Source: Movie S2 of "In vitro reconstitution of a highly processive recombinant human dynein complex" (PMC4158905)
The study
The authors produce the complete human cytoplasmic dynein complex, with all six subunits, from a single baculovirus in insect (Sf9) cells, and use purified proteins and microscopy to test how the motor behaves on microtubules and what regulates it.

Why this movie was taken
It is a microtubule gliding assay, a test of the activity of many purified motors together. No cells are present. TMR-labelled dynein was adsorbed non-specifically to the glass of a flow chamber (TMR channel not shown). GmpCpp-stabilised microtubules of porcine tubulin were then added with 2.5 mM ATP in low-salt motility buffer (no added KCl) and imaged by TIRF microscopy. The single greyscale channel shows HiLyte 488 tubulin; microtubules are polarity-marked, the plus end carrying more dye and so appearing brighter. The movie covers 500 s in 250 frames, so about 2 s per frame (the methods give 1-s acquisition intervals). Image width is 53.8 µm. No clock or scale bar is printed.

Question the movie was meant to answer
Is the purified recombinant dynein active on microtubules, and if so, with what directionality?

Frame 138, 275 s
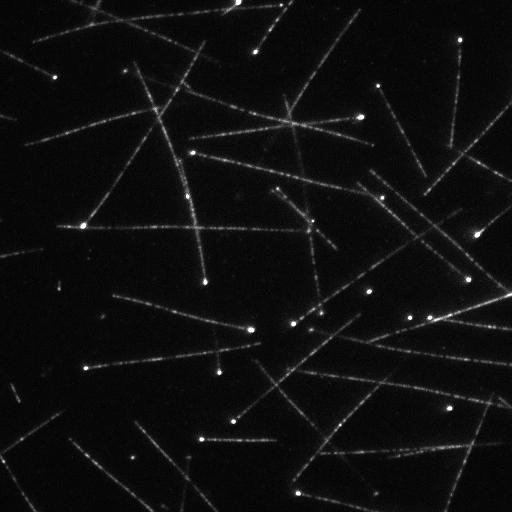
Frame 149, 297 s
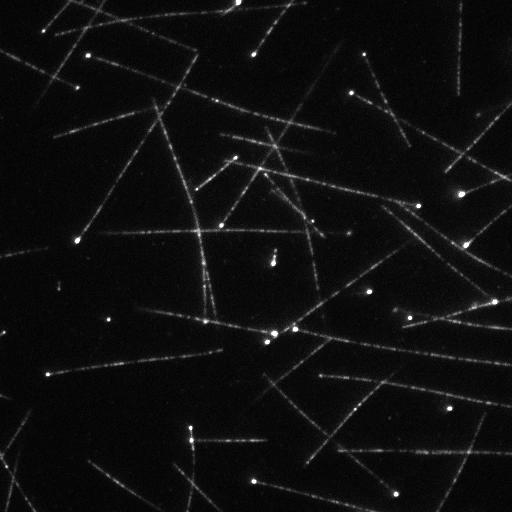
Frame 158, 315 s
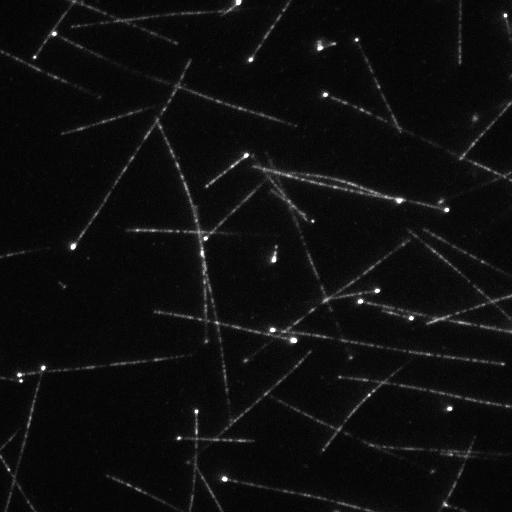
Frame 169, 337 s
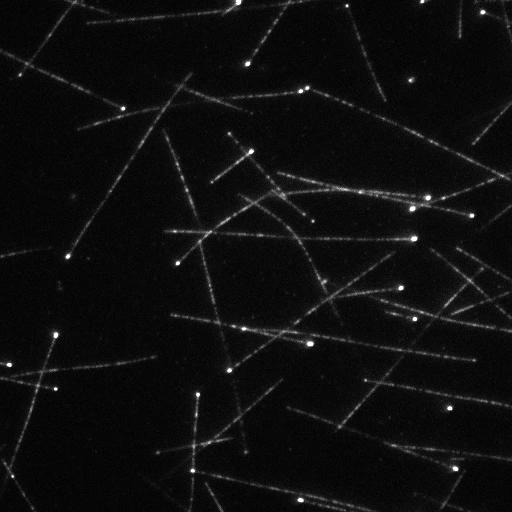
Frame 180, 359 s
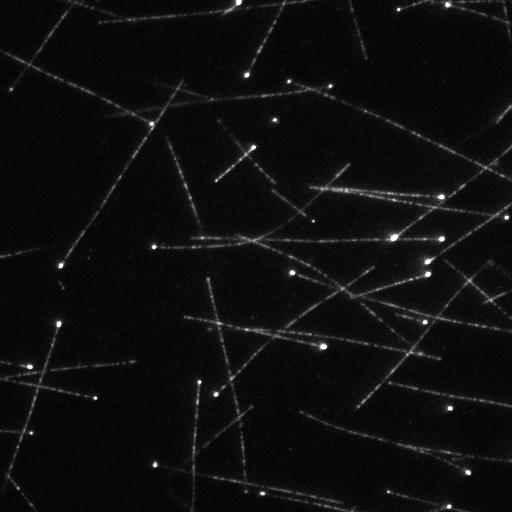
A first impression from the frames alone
One filament goes through three states: towed, pinned and pivoting near its plus end for over 130 s, then abruptly gliding at full speed. Seen: the bright tip travels with the long filament until about 303 s, then almost stops. The same filament appears to be the one noted as rotating at 384 s. Its cap stays nearly still while its rear swings round, so the pivot lies near the plus end. The cap moves only about 1 µm between 414 and 442 s, then about 6 µm between 442 and 470 s (about 0.2 µm/s). Linking these episodes is new relative to the notes. Inference: motors along the lattice were working but opposed by one strong plus-end contact, and losing that contact gave full speed at once. This looks like switching between pinned and free, rather than gradual motor recruitment.

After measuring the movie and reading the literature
Slowed microtubule freed as others cross it
One short microtubule was carried along by another, crept about eight times too slowly for two minutes while sliding through one fixed point on the glass well behind its front tip, and then reached full speed within about four seconds, shortly after another microtubule's tip ran into it at that point.

What cannot be tested comes first: this is one filament in one movie, the dynein channel is not supplied, and 0 of 3 other movies opened show gliding. Causes below are inferences.

The three episodes belong to one microtubule. A 5.4 um filament, S, lands around frame 130, rides with its bright plus end at the trailing end of a long gliding filament at about 150 nm/s while its own rear floats out of focus, then lies flat at frame 150 and parts from its carrier. For 130 s it creeps at a mean of 32 nm/s; within about two frames at 220-222 it reaches about 240 nm/s. Static spots rule out stage movement.

The pivot is not near the plus end. Fitted as a rigid rod during its main turn, S has a fixed point P1 2.5 to 3.8 um behind the cap, and its two ends swing in opposite directions. Its axis stays within 63 nm of P1 to frame 216 while S slides forward, as a point contact on the glass permitting slow sliding would give.

The release is more crowded than the note suggests. Filament C's plus end reaches P1 at frame 214 (0.13 um away) and pushes S's rear; by frames 218-220 S is 0.3-0.5 um off P1. A's rear leaves S at 218-219. B, across S's cap since about 195, clears it at 220-222 and speeds up from about 95 to 240 nm/s in the same frames. So loss of opposing contacts, as the first reader inferred, is likely, but not of one plus-end pin.

Measurements against a simple story: only 1 of 3 filaments arriving on S (C, the one at P1) was followed by release. S stayed slow for 2-4 frames after leaving P1. S was slow before A or B arrived, which speaks against crossings as the sole brake; and B ran at 169-207 nm/s early in its crossing of S, slowing only when another filament met it, so their joint speed-up may be partly coincidence. An automatic search found 0 of 6 clear repeats, but missed S itself.

The paper treats the assay in aggregate: 0.30 +/- 0.11 um/s here, faster and narrower with 50 mM KCl, with drag suggested in review. Transient pinning against dynein is known in cells (PMC4790857); pivoting on surface motors is, from memory, classic. What remains new is one release following another filament's tip at the contact, read after the fact. The frame interval (1 or 2 s) is uncertain and scales all speeds together.

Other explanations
1. Cap-end pin (the first reader): the sharp switch fits, but the cap moves 3.7 um in the held phase and the fixed point is 2.5-4.7 um behind it. As a pivot location, 5%.
2. Crossing filaments alone hold S. FOR: B and S speed up together as B's rear clears the cap; A was on S from about 162 to 218. AGAINST: S was already at about 25 nm/s in 154-161, before A crossed and before B arrived at 194-196. B ran at 169-207 nm/s in windows starting at 198-206 while already crossing S's cap, and slowed only from about 207-208, when another filament's cap reached B; so the crossing with S did not by itself brake B, and B's speed-up may have another cause. As whole cause 20%.
3. Locally poor motor patch, S leaving it: several caps cross the area at 95-219 nm/s, but others there move at 52-67 and some filaments have fluctuating, unattached ends. Gradual speed-up expected; the jump takes about two frames. 15%.
4. Gradual recruitment as lattice comes down: S's rear was on the surface by frame 150, 70 frames before release. 5%.
5. Artefact (stage jump, dropped frames, wrong identity): static spots move at most 1.3 px, frame differences show no jump, C's speed does not jump (it dips to 116 nm/s at 214-220, then 136), identity continuous. Under 2%.
Rivals overlap, so the figures do not sum to 100%.

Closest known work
Nearest opened: PMC4790857 (passages). In cells, dynein pushes microtubule segments towards transient pinning points, typically lasting under 1 minute; on release the stationary segments move. Same: transient point contact opposing dynein, then release. Left as new here: purified dynein on glass, slow slide-through of the contact, and another filament's tip at the contact just before release (1 event).
PMC4569553 (passages): pig dynein gliding; passages read concern rotation about the long axis and probes momentarily stuck between surface and microtubule (kinesin-8). Differs: no in-plane pivot or release in what I read.
PMC12056559 (abstract only): simulated filaments pinned at one end on motors; permanent pin.
PMC3424228 (abstract only): few-motor gliding theory.
PMC12100704 (abstract only): lower ionic strength strengthens kinesin-microtubule interaction in gliding.
From memory, not tested: pivoting about single surface motors is a classic kinesin gliding result (Howard and colleagues, 1989), and sticking on inactive motors is a routine gliding nuisance. Searches found no report of a crossing filament freeing a held dynein-driven microtubule; they matched titles and abstracts only.

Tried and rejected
Automatic linking of all bright caps (374 tracks): broad speeds, no clean two-state distribution, which does not support a general pinned/free switch; tracks fragment and include lattice speckles and debris, so no rate is given. Its list of six slow-to-fast sites gave no clear match and missed S.
Backward tracking of the S cap before frame 149 jumped to another filament; replaced by raw detections. Debris drift check failed once (NaN), redone with static tracks. The second turn's fitted point (246,136) lies on S's later glide axis, so it is not read as a second contact. Four other cap-like tracks pass within 3 px of P1 (closest at frames 127, 141, 157, 163), some probably lattice speckles; not used, but P1 was thus not visited by C alone. B's track after frame 226 (speeds down to 62 nm/s) may have slipped and is not used. P1's brightness after release is confused by filaments passing over it and shows nothing either way.

